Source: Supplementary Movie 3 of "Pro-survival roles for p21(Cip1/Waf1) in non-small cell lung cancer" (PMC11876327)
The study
The authors use single-cell and long-term imaging of human non-small cell lung cancer lines, with p21 intact (p21WT) or knocked out (p21KO), to ask what p21 does during normal proliferation and after chemotherapy.

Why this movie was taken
It is one of four movies (p21WT or p21KO, each with vehicle or gemcitabine) from a long-term growth assay. This one shows NCI-H1944 p21WT cells given vehicle only, with no drug. Cells were plated in a 96-well plate and imaged for 1 day; vehicle was then added for 3 days and washed out, and imaging continued for 24 more days in normal medium. It is a single greyscale, label-free field from a CellCyteX live imager; no fluorescent marker is shown. The printed clock is in hours:minutes, from 00:00 to 672:11; 169 frames, so about 4 h apart. Scale bar 100 µm.

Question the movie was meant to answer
How do the number, coverage and appearance of p21WT cells in this field change over 28 days, before, during and after vehicle treatment?

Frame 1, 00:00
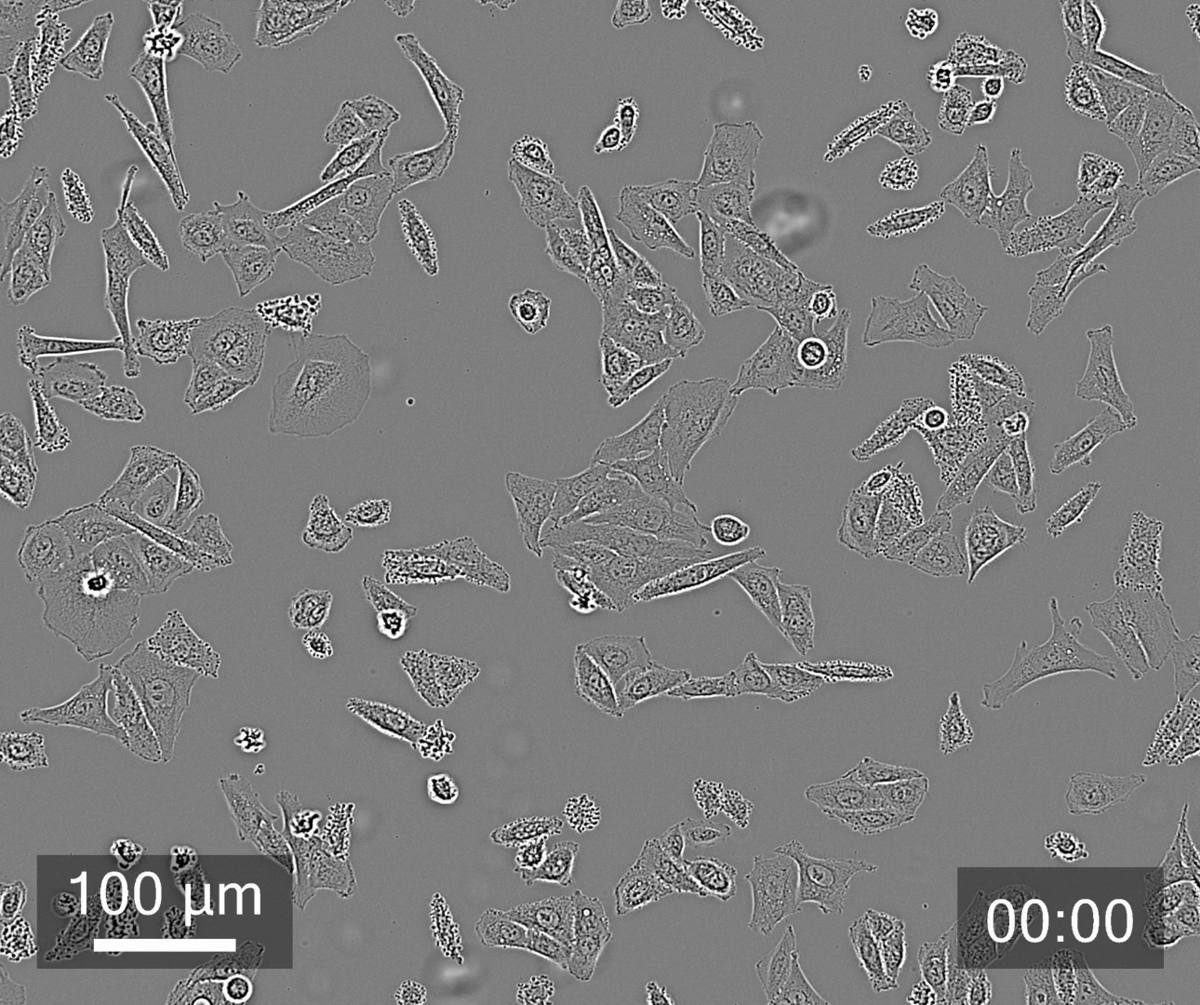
NCI-H1944 is a human lung adenocarcinoma line that grows as an adherent epithelial sheet. Its cells anchor to the plastic, spread, hold on to their neighbours and cycle through growth, DNA replication and a rounded-up mitosis. p21 restrains that cycle by binding cyclin–CDK complexes. In other work, p53 induces it after DNA damage, and even undrugged cells can switch it on after replication errors, so that some pause while their sisters keep dividing. Here p21 is intact and no drug will be given, so the movie sets the baseline: how far p21-competent cells fill the space over 28 days. Without a marker, p21 and cell-cycle phase cannot be read directly.

At the start the population is attached but sparse, with islands of a few to a dozen or so cells and scattered singles leaving more than half of the substrate free. Many cells are already well spread, thin enough to show nuclei and nucleoli, and share tight borders, as in the four-cell island; such clusters could be clones or cells plated together. Others remain narrow or compact with rough, refractile surfaces, probably still spreading after plating. A few are round and bright, and one frame cannot separate mitotic cells from loosely attached or dying ones.

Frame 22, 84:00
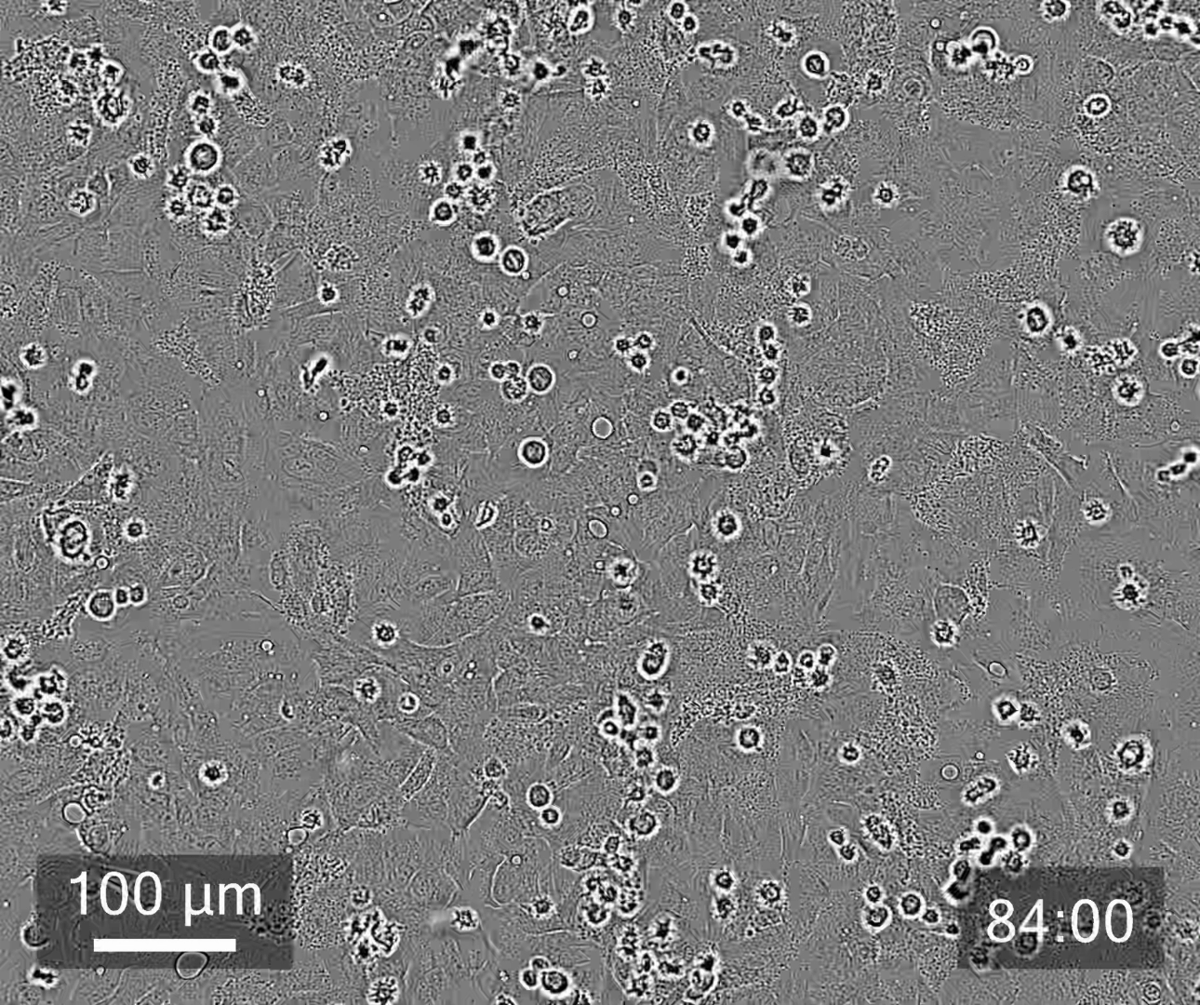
The population has closed into a continuous sheet through division, spreading and migration. Islands extended thin, broad edges into free space and fused: the four-cell island had met its neighbours by about 28 h, and bare substrate fell from about a quarter of the field at 24 h to less than a tenth at 40 h and a few per cent at 56 h. The last large gap, a channel roughly 270 µm long and 50 µm wide in the lower-left sheet, was still open then; thin-edged cells advanced along it until a small remnant was left at 76 h and none by 84 h. Expansion continued across vehicle addition at about 24 h with no visible pause, so intact p21 does not prevent expansion here, though individual arrested cells could be hidden.

Crowding builds while the last gaps close. Round, bright cells multiply from 56 h and cluster on top of the sheet, more than doubling by 84 h. Some smooth, isolated ones are probably mitotic, but the many ragged clumps are more likely dying, extruded or loosely attached cells; crowding drives live-cell extrusion in other epithelia (PMC12571905). Frames 4 h apart cannot reliably follow a mitosis.

Granular cells persist as flat patches in the sheet, so incomplete spreading alone no longer explains that texture; vesicles or droplets are possible.

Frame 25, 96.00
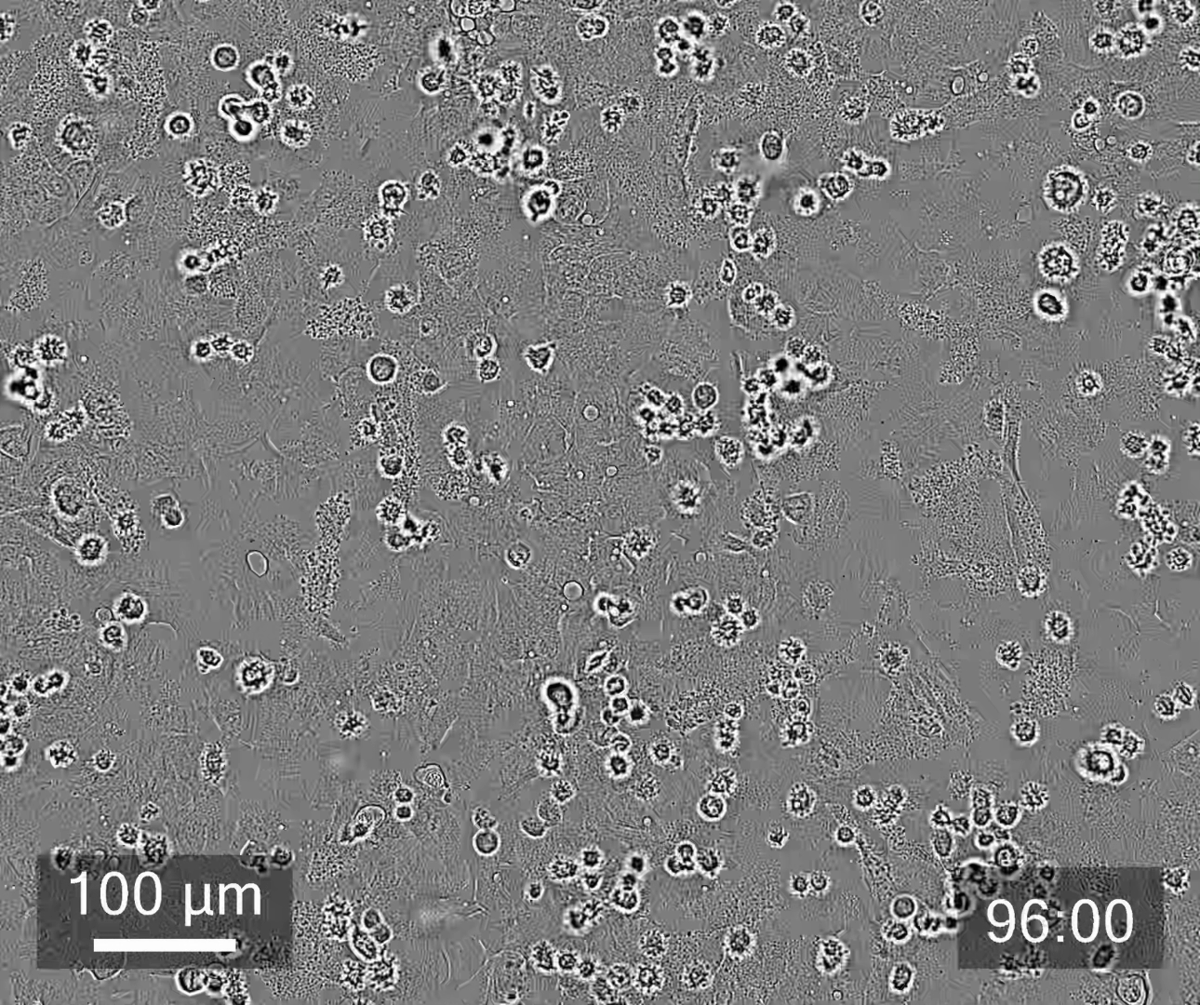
The sheet stays closed while the population on top of it keeps building, so added cells now show up as crowding rather than spread. Round cells become somewhat more numerous and more widely scattered. The central clump lasts the full 12 h, and a second one gathers beside it from about 88 h. Mitotic rounding usually lasts about an hour, so such persistence argues that most clumped cells are not mitotic, although individuals cannot be followed and turnover is possible. They are more likely extruded, dying or loosely attached cells that drift and stick together.

Division probably continues beneath them. At 92 h, several pairs of smooth, matched, partly flattened cells lie in the sheet where none were evident at 88 h, and by 96 h they are no longer distinct, as expected of daughters respreading. Confluence has therefore probably not arrested every p21-competent cell.

Vehicle washout is due about now. No gaps have opened, so the sheet enters recovery intact.

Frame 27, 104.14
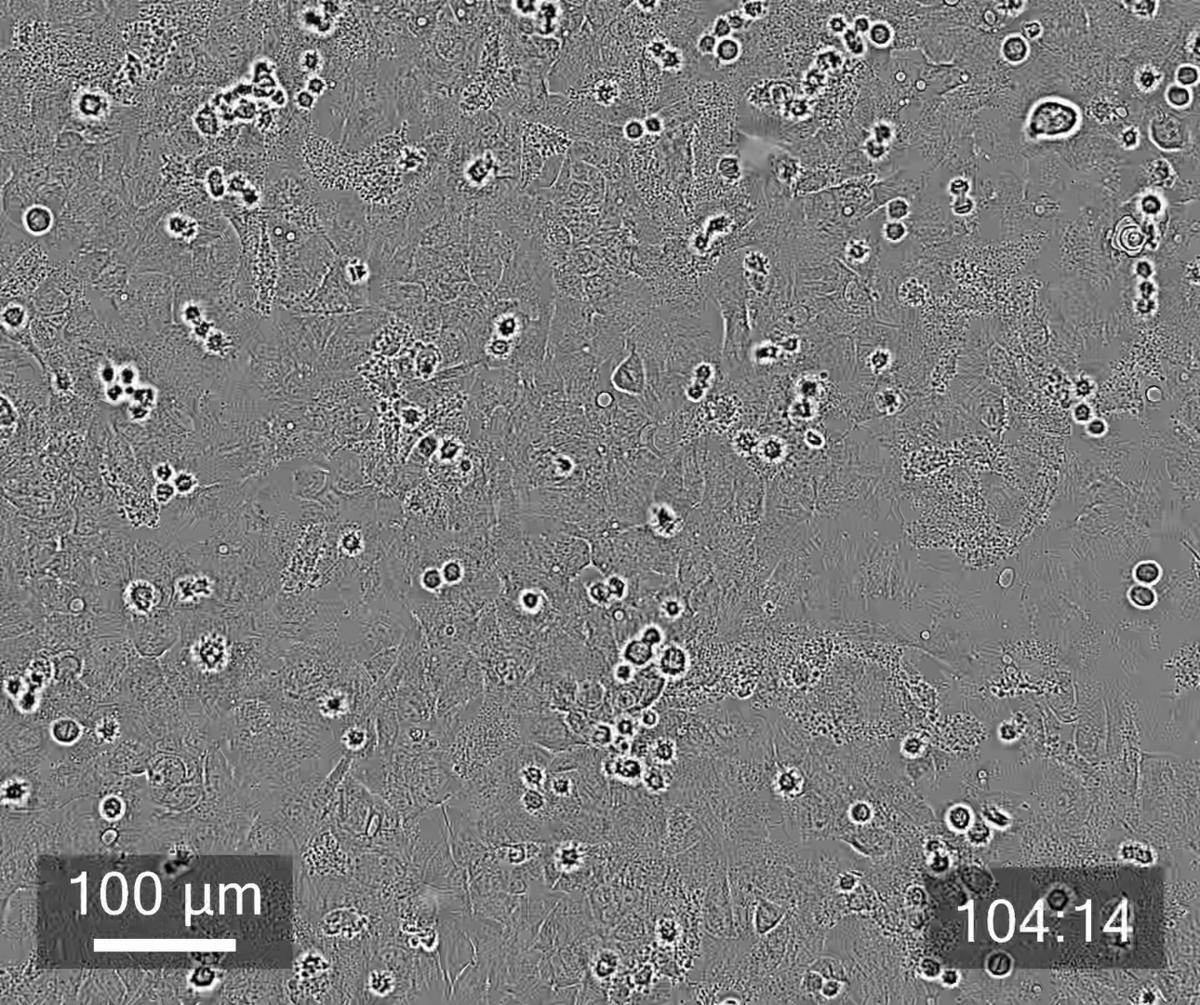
The sheet has shed much of its loosely held upper layer. Between 96:00 and 100:34, round cells fall by perhaps half and the two central clumps largely disappear, while the cells beneath stay confluent. So abrupt a loss, at the scheduled washout, is best explained by fluid exchange carrying off weakly anchored cells, rather than by a sudden wave of death or mass respreading. That supports the earlier reading of the clumps, although mitotic cells, which also hold weakly, may have gone with them.

The loss stops there: by 104:14 the round cells thin no further and are probably already a little more numerous, and the upper-left clump survives, so some stay attached to the sheet or each other while new ones begin to replace those lost. Division probably continues: smooth round cells show a dark bar across the middle resembling a metaphase plate, one at 100:34 and another at 104:14, with smooth touching pairs nearby. Granular patches persist too, so they belong to the adherent cells. This drop in round cells therefore does not show p21-driven arrest.

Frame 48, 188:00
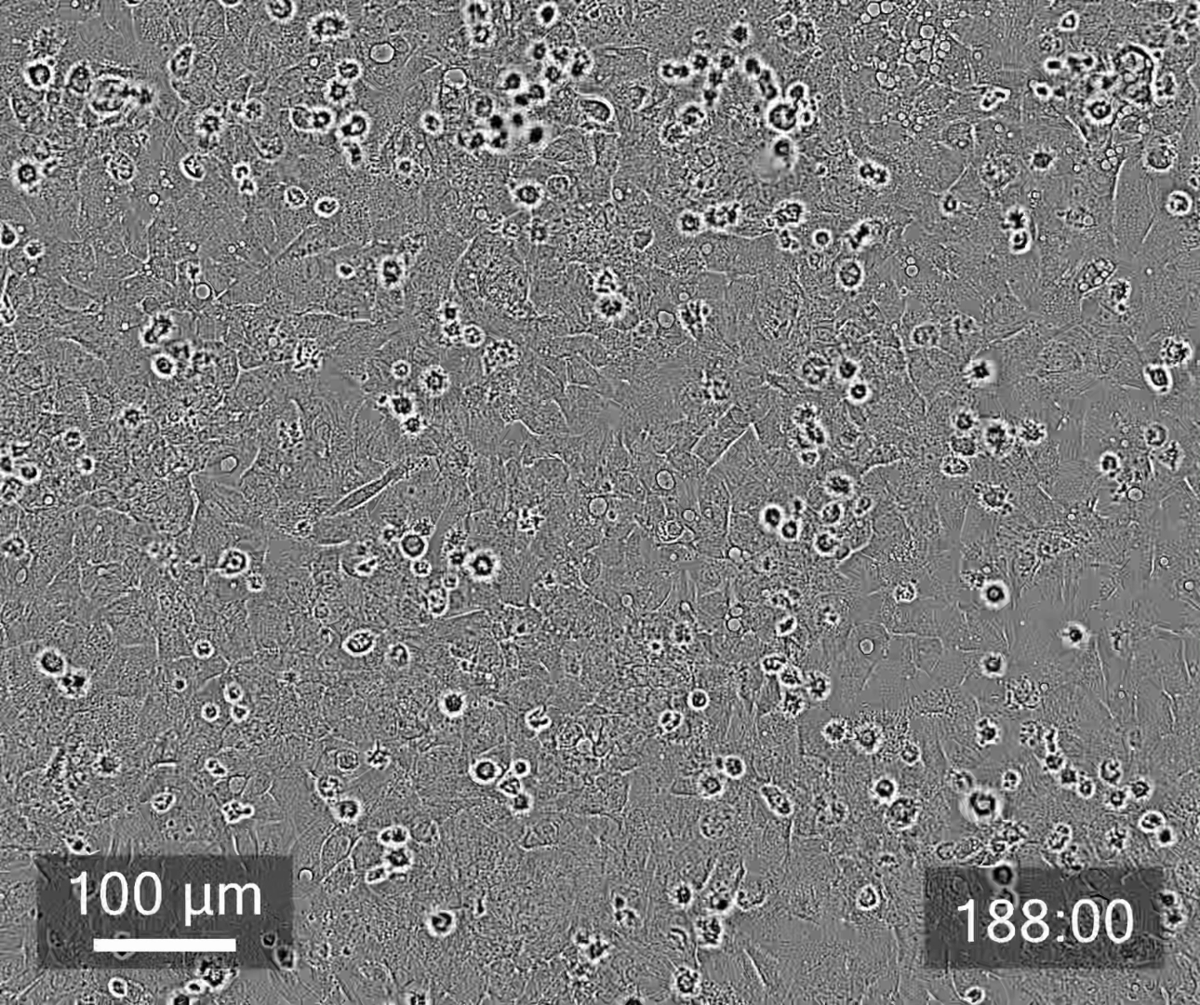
The sheet stays confluent and rebuilds its loose upper layer, then settles into apparent turnover. Round cells rise steeply by 120:01 and stay abundant at 132:00, which supports the view that washout removed shed cells without stopping their production. After that they show no sustained rise, and by 188:00 they are somewhat fewer and mostly ragged or shrunken, so new shedding is probably balanced by breakdown or detachment. Some in the upper clumps blur out of focus, as expected of cells stacked above the sheet.

Division has probably slowed. Smooth, large, mitotic-looking cells are frequent at 120:01 but scarce by 188:00. Crowding or nutrient depletion could cause this, with p21 or p27 enforcing the pause, but neither can be read here.

The adherent cells also change: discrete granular patches give way to a more even, fine texture, and clear round bodies gather near the upper edge, possibly vacuoles or blebs, suggesting remodelling or stress in a sheet that remains intact.

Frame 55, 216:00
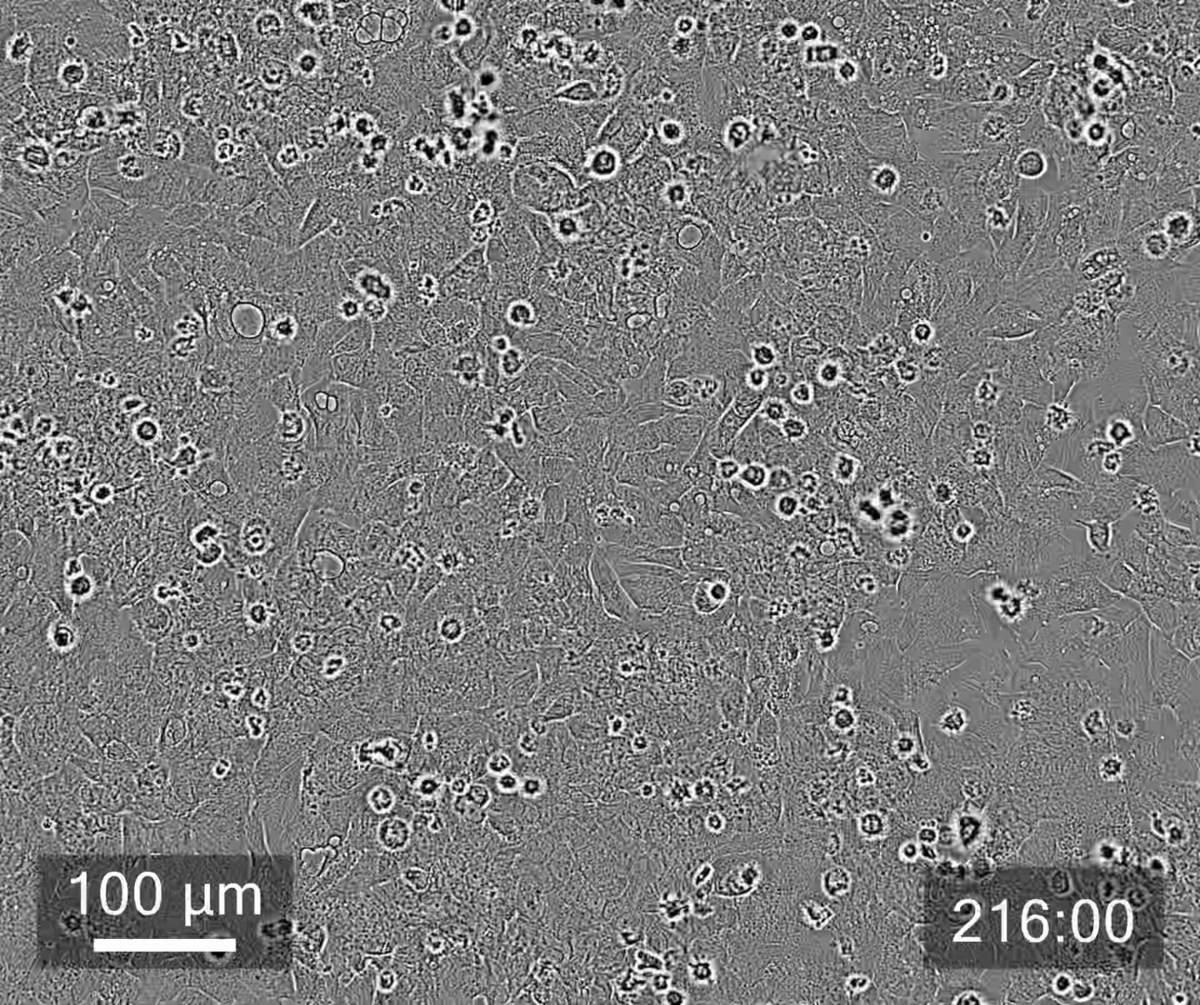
The population holds in a steady state: the sheet stays closed, and the loose layer shows no sustained rise, perhaps thinning slightly by 216:00. New round cells probably still replace those that disintegrate, float off or respread. The clump right of centre near the upper edge largely disperses by 212:00, while the neighbouring one shrinks and rearranges but persists. This gradual loss and reshuffling fits weak adhesion and contrasts with the abrupt loss at washout.

Division is probably slow but not absent. A small touching pair in the central sheet at 212:00 looks flatter in the same place at 216:00, as respreading daughters would, although two shed cells could also look like this.

The clear bodies are changing too. The field of small ones near the upper edge mostly goes, while fewer, larger ones appear elsewhere. One in the central sheet seems to swell until 208:00 and is gone by 212:00. That suggests fluid-filled vacuoles or blebs that collapse or detach, while the surrounding sheet stays intact.

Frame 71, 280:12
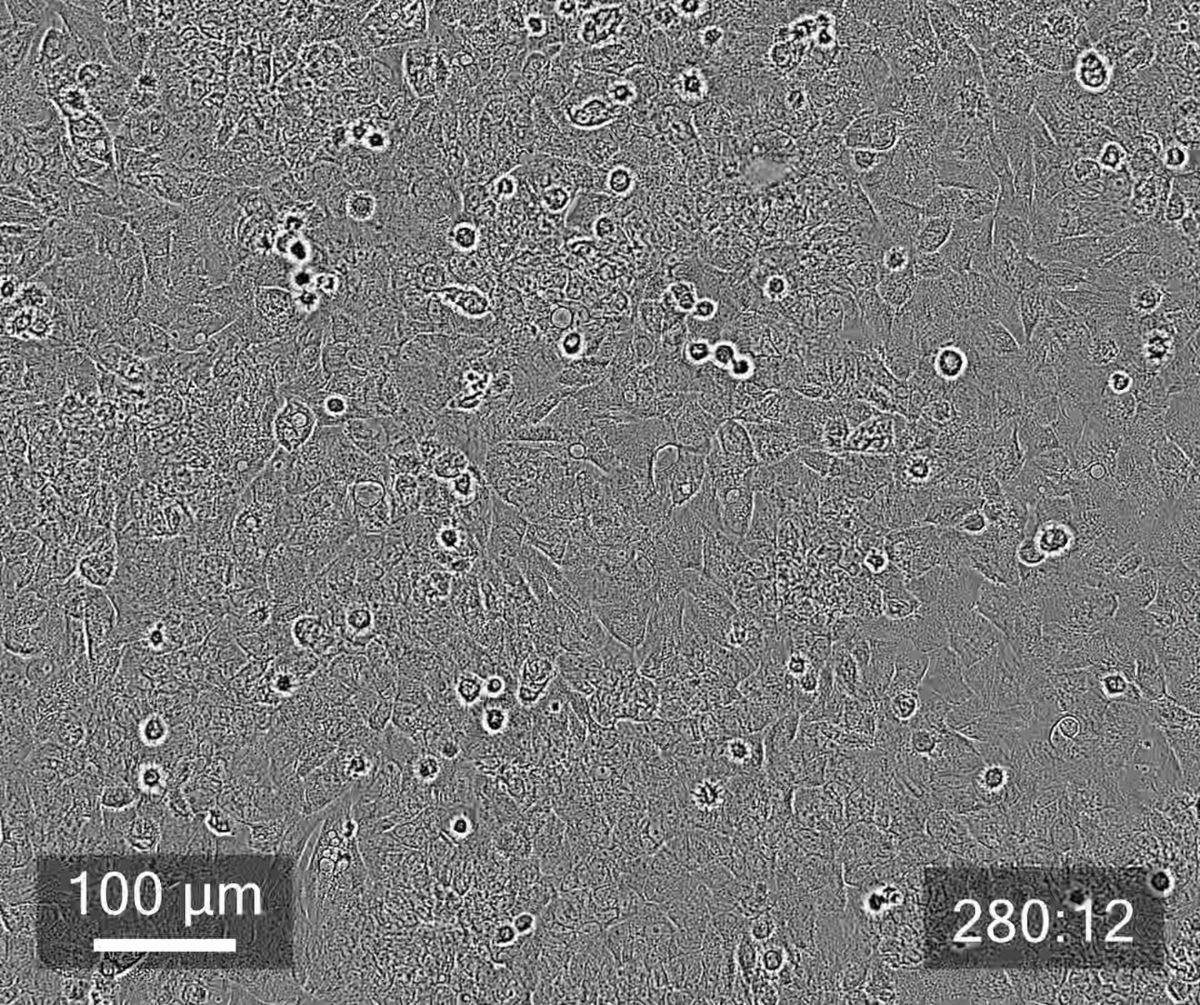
The sheet loses most of its loose upper layer a second time, while the adherent cells stay confluent. Round cells remain abundant to 256:00 and again at 264:37, supporting the balance between shedding and loss; the 260:00 image only shows them with weaker halos in a different focal plane. By 268:24 their number has fallen by probably more than half, and the upper clumps have mostly gone, so the loss fits within less than four hours. It follows directly on a scan that ran about 37 minutes late at 264:37, as a late scan also marked the washout, so a medium change probably rinsed off weakly held cells; spontaneous detachment is less likely for so abrupt a loss.

By 280:12 the layer has recovered only slightly, with a small chain and a clump on the sheet. The exposed cells look coarsely granular, and some oval, sharply outlined ones may be respreading or rounding. Fresh nutrients could revive division, but no clear mitotic burst follows.

The large clear body in the central-left sheet changes shape between 216:00 and 236:00, then is gone by 268:24, consistent with a deformable, fluid-filled vacuole or bleb.

